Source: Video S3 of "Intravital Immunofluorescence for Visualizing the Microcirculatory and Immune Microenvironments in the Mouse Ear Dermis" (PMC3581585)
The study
The authors surgically separate the two skin layers of the ear in living, anaesthetised mice (BALB/c unless noted), stain the exposed dorsal dermis with antibodies, and film vessels, matrix and immune cells with a fluorescence stereomicroscope.

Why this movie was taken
It is part of the basic check of the preparation after surgery. Green is antibody staining for collagen IV, a basement membrane component that outlines blood and lymphatic vessels, adipocytes, nerves and muscle fibres. Red is 155 kDa TRITC-dextran, a fluorescent tracer injected intravenously (100 µl of 20 mg/ml); the caption does not say when the injection was made relative to filming. Single panel, two colours overlaid. The printed clock runs from 12:27:54 to 12:37:56 PM, about 10 min, in 65 frames (about 9 s apart on average; the "5 frames/s" in the caption is probably playback speed). Scale bar 100 µm.

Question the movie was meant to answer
Where is the injected tracer found in the exposed dermis over time, relative to the collagen IV-stained structures?

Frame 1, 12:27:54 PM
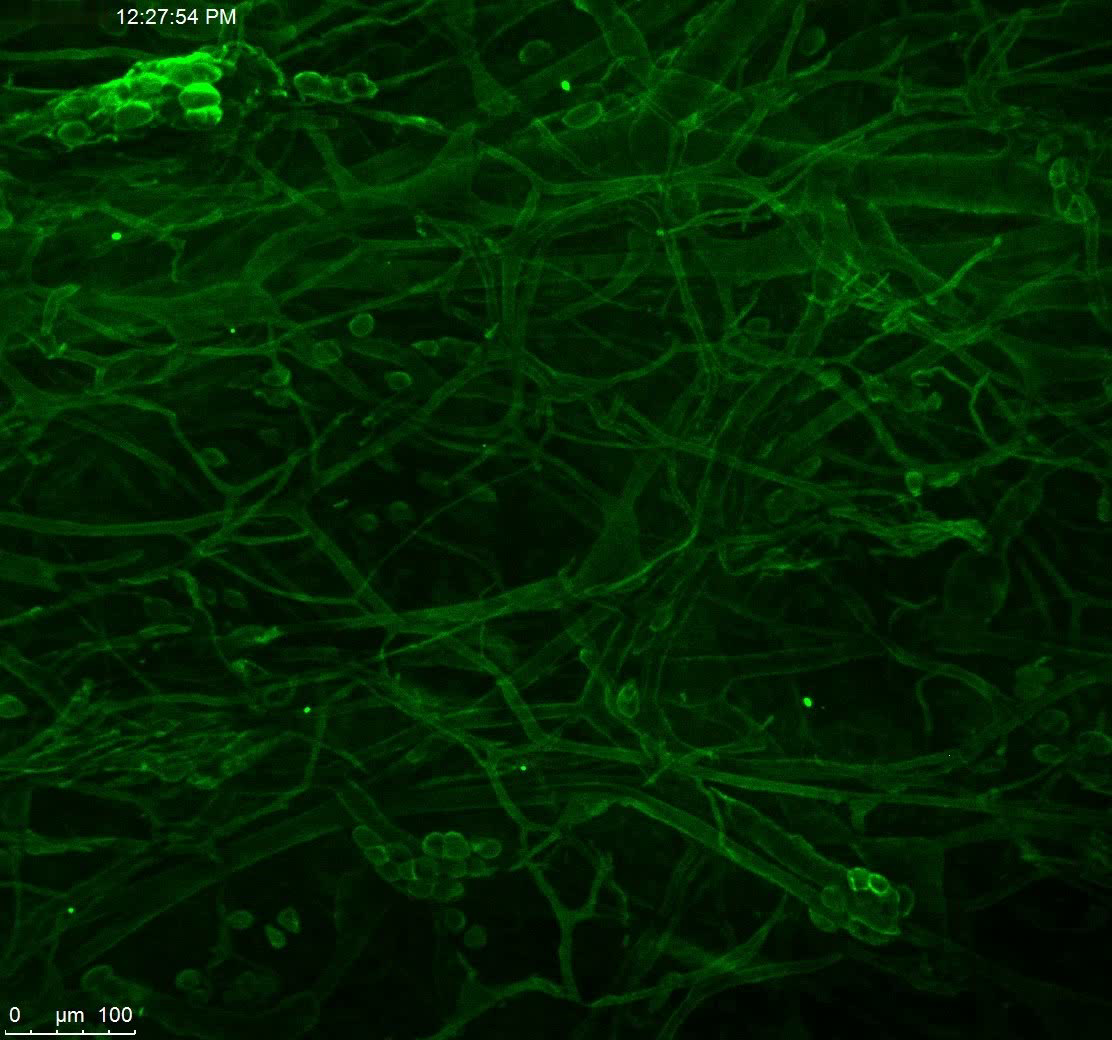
The exposed ear dermis is a crowded microvascular bed, and collagen IV antibody has reached the basement membranes that wrap nearly every structure in it. Endothelial cells and pericytes lay down these sleeves, so thin branching capillaries stand out as a mesh among broader tubes, probably arterioles, venules and perhaps lymphatics, which this one marker cannot tell apart. Adipocytes, each inside its own basement membrane, appear as rings, some single and some packed in grape-like clusters; the frayed parallel bundles may be small muscle fibres or nerve.

In a healthy bed, blood flows from arterioles through capillaries to venules, and the endothelium with its glycocalyx holds back most large molecules. Dextran of 155 kDa should therefore stay largely in plasma, crossing slowly unless surgery or inflammation has opened the junctions, chiefly in venules. The tracer thus tests two things: which collagen IV tubes are perfused, and whether their walls still hold.

At this moment no TRITC-dextran is evident in any vessel lumen or in the tissue between. Most likely the tracer has not yet arrived, although an absence of flow or a signal too weak to detect would look the same. Outlined walls alone do not show that blood is moving.

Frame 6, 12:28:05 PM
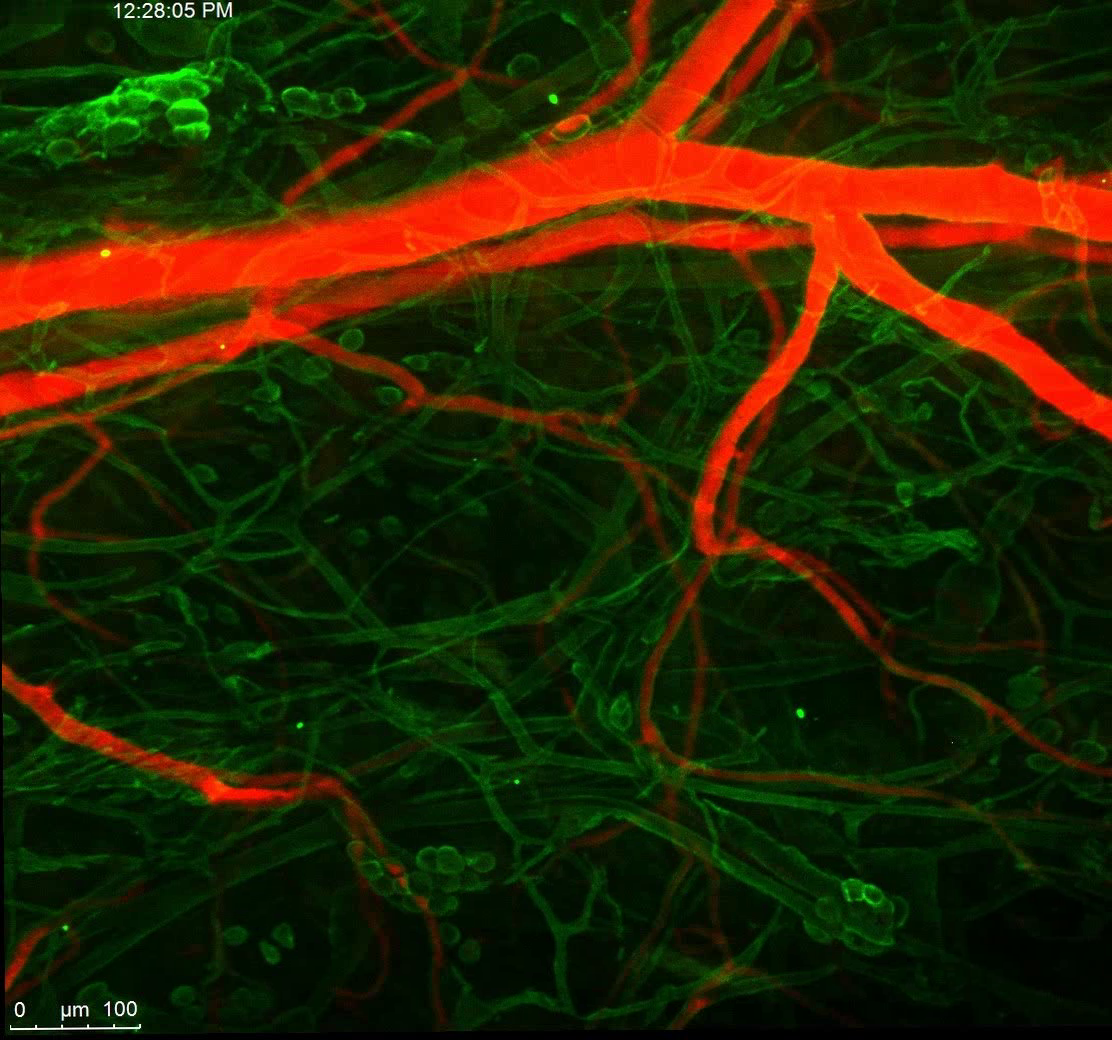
Plasma carrying TRITC-dextran now fills a branching vascular tree, so these collagen IV tubes are open and connected to the circulation. A trunk about 50-55 µm wide runs beside a narrower, dimmer companion, the usual arrangement of a venule with its arteriole, though flow direction is needed to confirm this. Branches from both taper into thin vessels, one passing alongside a grape-like adipocyte cluster.

The trunk and its companion filled between frames, so which came first is unknown. In other mouse ear dermis, a dextran bolus reached arterioles within about 10 s and venules later [PMC6048163]. The lower network is still filling: past the junction by the grape-like cluster, tracer fades along a slender vessel, probably an advancing front, and a branch nearby is labelled mainly at its far end.

The walls appear to be holding: the dextran has sharp edges and the matrix between vessels stays mostly dark, though it is too early to exclude slow leakage. Much of the collagen IV mesh carries no visible tracer. Those sleeves are probably a mix of lymphatics, nerves and muscle, plus capillaries that are unperfused or too thin to register.

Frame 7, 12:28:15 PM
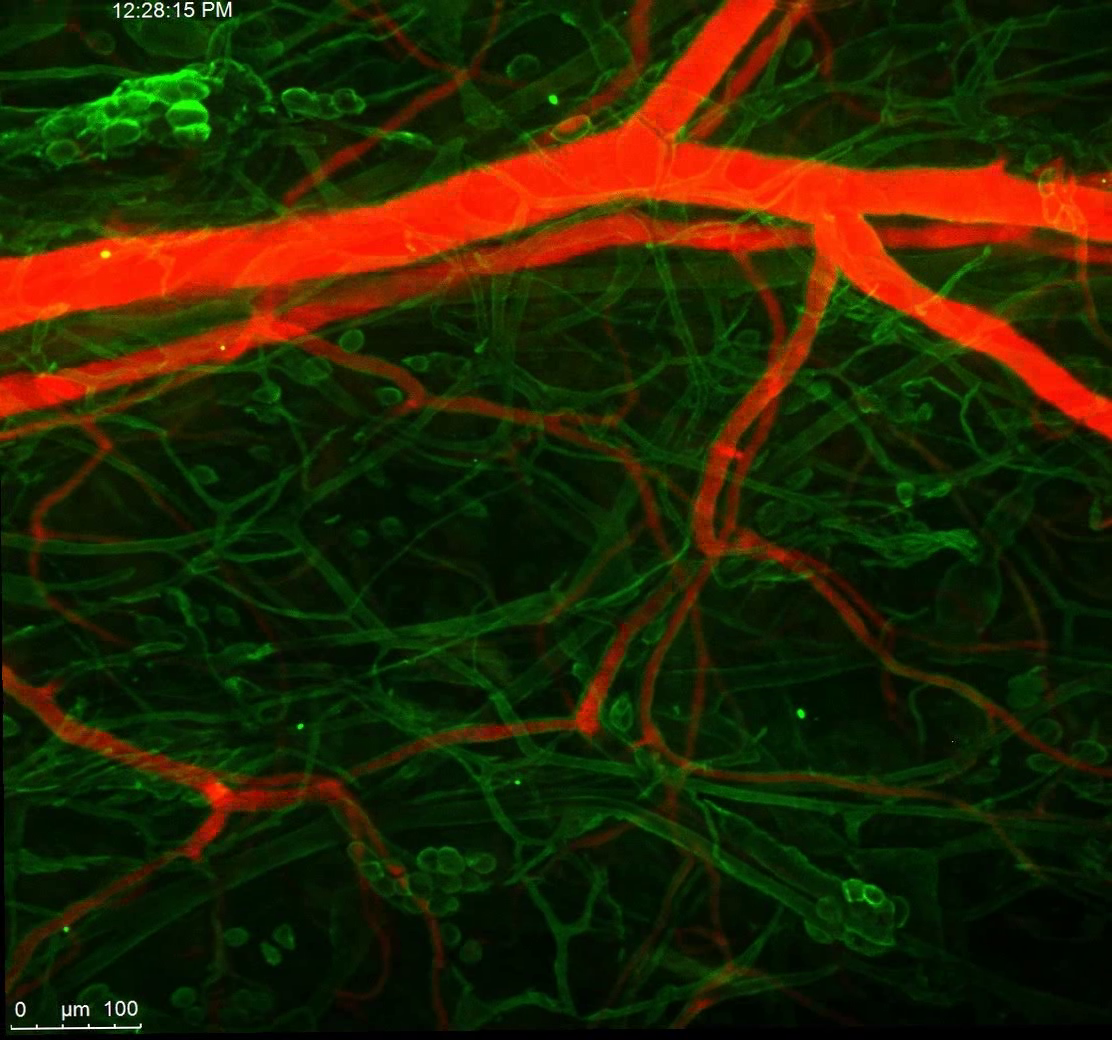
TRITC-dextran plasma is advancing from the lower network into the vessel that bridges to the paired side branches. The front has run along the slender vessel from the grape-like cluster and turned the bend. In the bridge, roughly 15-20 µm wide, tracer is strong at the bend and fades toward the side branches. The end beside the already labelled elbow is the emptiest part, so blood here flows from the lower network toward the wider side branch. The front moved about 270 µm in some 10 s, a mean of roughly 25 µm/s; this is slow but within the range below 100 µm/s reported for ear-dermis venules [PMC6048163]. A second gap has also closed, on the branch whose far end alone carried clear tracer before.

The wider side branch dims by about a third at the same time. The bridge is probably pushing its unlabelled blood ahead of the front and diluting plasma in that branch. A wider branch draining toward the trunk would fit a venule, which supports that reading of the trunk without proving it. The matrix beside most vessels remains dark, with no clear leakage.

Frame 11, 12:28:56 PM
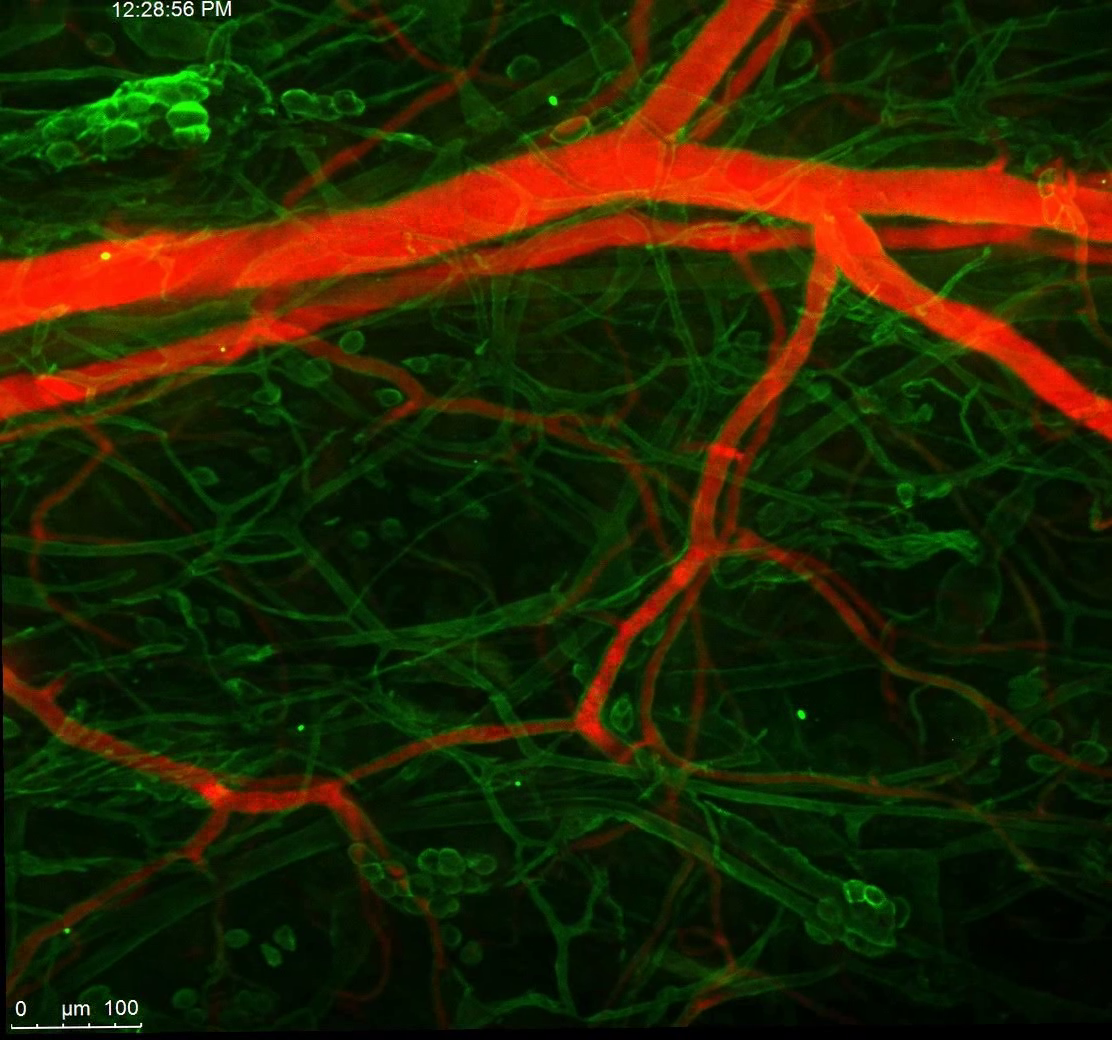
The bridge has gone from partly to fully filled with TRITC-dextran plasma, so it is now an open, broad connection. At the start its bend was well labelled but the stretch below the side branches was faint. That stretch brightened and its labelled width grew over about 20 s, the last part of a front coming up from the lower network. A short stub beyond the bend is filling more slowly, which suggests little flow through it.

The wider side branch does not regain its first brightness; it levels off about a third lower, now labelled evenly down to the junction. It probably receives a steady mixture of its own blood and blood from the bridge. The trunk's signal also fell early on, perhaps because the tracer is mixing through the circulation, though bleaching is possible.

A faint, soft-edged glow has appeared beside the lower network's main vessel where it enters at the edge of the field. Its signal has about doubled over the last 40 s while the vessel stayed level. This could be a first local leak, or a deeper vessel filling out of focus. Elsewhere the dextran edges stay sharp and the matrix and adipocytes stay dark.

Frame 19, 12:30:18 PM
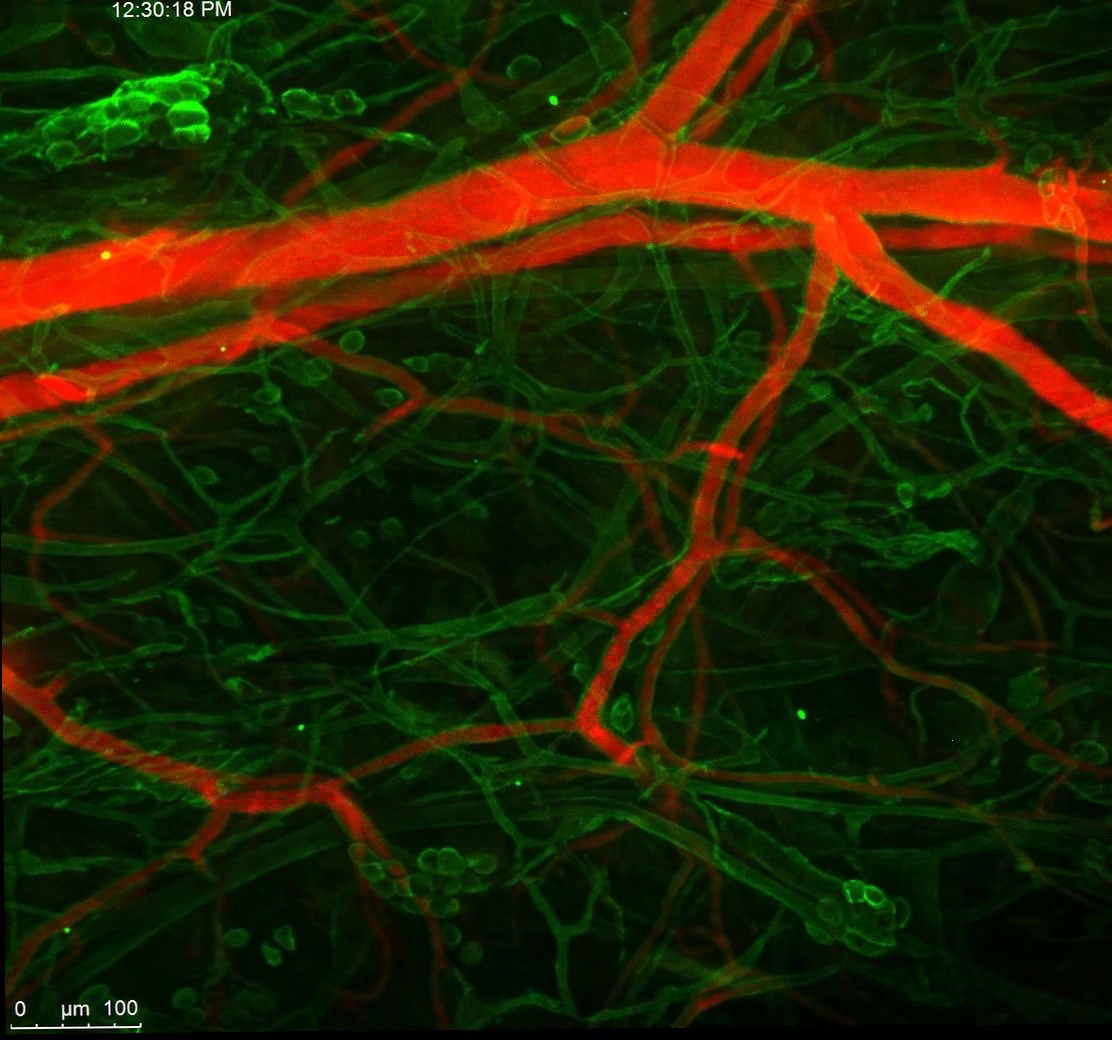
The bed is now filling fine side branches while the main vessels hold steady. A twig off the bridge, at first only a labelled stub, fills with TRITC-dextran over about 30-50 s until it joins a faint thin vessel roughly 40-50 µm away, and it stays filled. The stub beyond the bend brightens over the same period, and a thin twig beside it starts to fill. The short cross-branch over the paired side branches also extends its tracer along a finer continuation.

The pace is far slower than normal capillary flow, which would cross 40 µm in about a second. Slow or intermittent flow is likely, with mixing; diffusion of this dextran could cover much of that distance in 40 s. Such creeping filling does not show normal flow direction.

Dextran also appears to be leaving the vessel at one place. The soft-edged glow beside the lower network, at the edge of the field, has doubled again and is widening, while the adjoining vessel is little changed. A local leak is now the most likely reading, though a deeper vessel or lymphatic filling is not excluded. Other vessels still show no extravascular halo, and many collagen IV sleeves lack visible tracer.

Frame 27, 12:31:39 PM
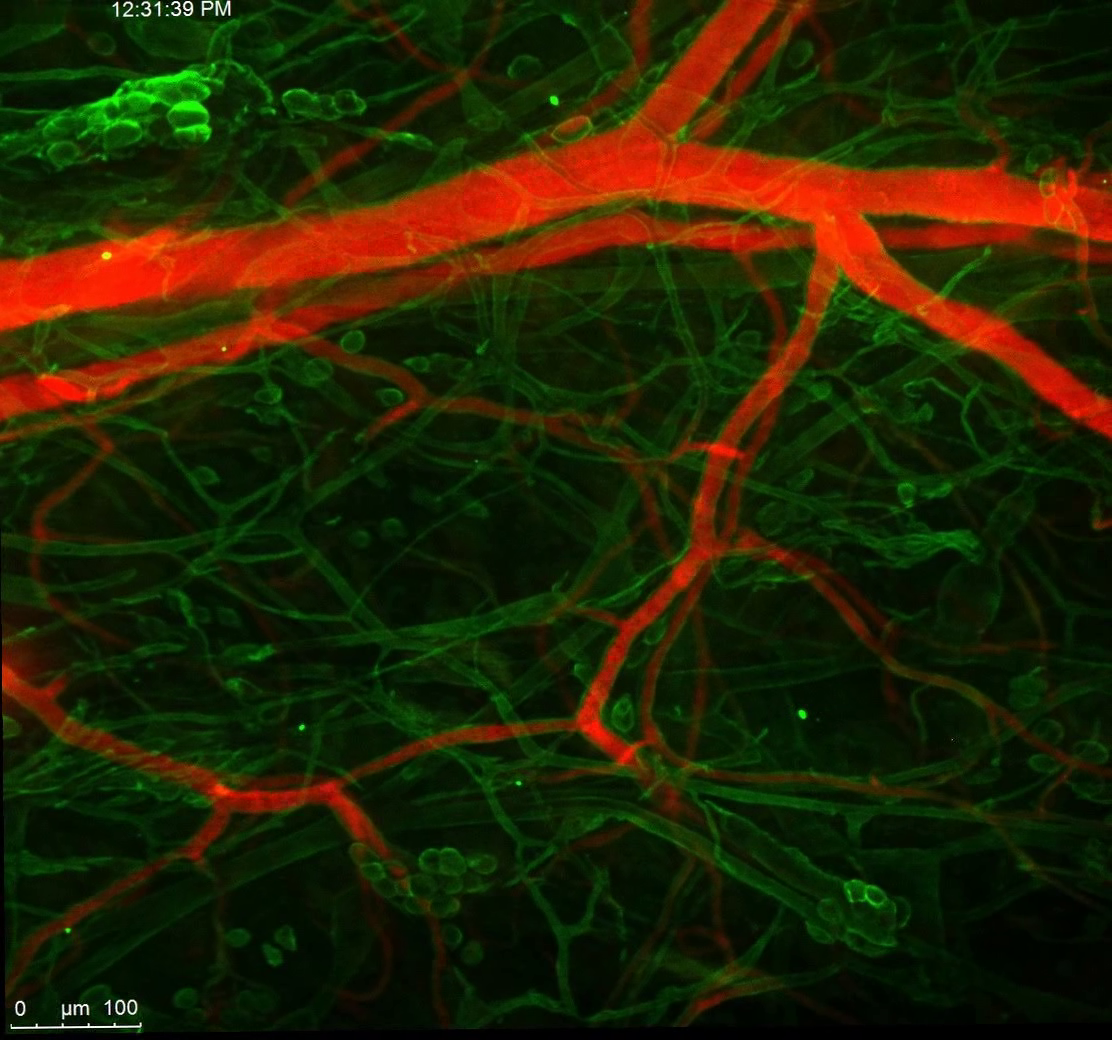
The larger vessels hold the same TRITC-dextran pattern for another 80 s, while tracer keeps creeping into fine ones. The twig beside the bend strengthens along its length. The cross-branch over the paired side branches extends further along its fine continuation, and a vessel between the trunk and the brightest adipocyte cluster begins to fill from its trunk end. The twig that filled earlier off the bridge stays labelled, so it received more than a passing pulse.

The slender segment joining the lower network to the bend loses signal for two short spells and refills, and the bridge dims with it. Red cells or tracer-poor blood passing through would do this, as would intermittent flow, without the vessel closing.

The glow beside the lower network keeps growing and now reaches about 70 µm from the vessel. Tissue close to the vessel brightened first and tissue 50-60 µm away followed more than a minute later. A vessel merely out of focus would brighten all at once, so dextran is probably spreading through the matrix from a local leak at or just beyond the edge of the field. Elsewhere dextran ends sharply at the vessel edges and no similar haze appears around adipocytes.

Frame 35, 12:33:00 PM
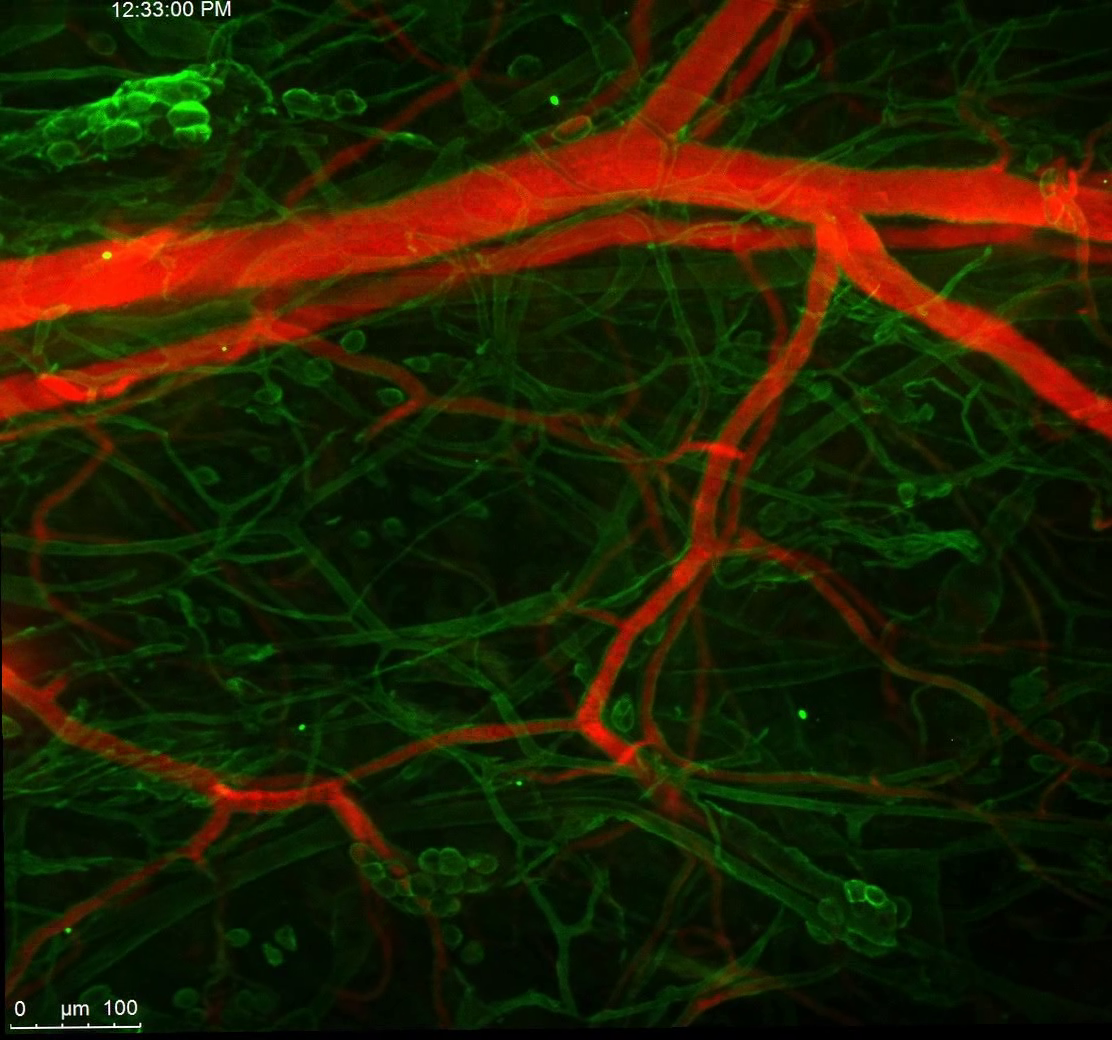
The larger vessels hold steady for another 80 s, but fine vessels are still filling. The thin twig beside the bend gains tracer along its outer half. The vessel reaching from the trunk toward the brightest adipocyte cluster fills further outward, and the fine continuation of the cross-branch over the paired side branches brightens slightly. The slender segment that had briefly lost signal stays labelled, supporting a passing interruption rather than closure. The trunk, its presumed arteriolar companion and their branches keep their calibre, so no spasm or obvious dilation is visible.

Trunk signal falls by under a tenth, and collagen IV falls similarly, so bleaching or focus is more likely than loss of plasma tracer. Dextran this large is poorly filtered by the kidney. A steady level does not measure flow, however, because stalled labelled plasma would look much the same.

The haze beside the lower network still grows, but more slowly, to roughly three-quarters of the adjoining vessel's brightness. The suspected leak may be slowing or the tissue nearing balance with it. Other matrix and adipocytes gain no comparable haze, so the barrier fails locally rather than across the bed. Sleeves without tracer may be nerves, muscle fibres, lymphatics or capillaries still awaiting inflow.

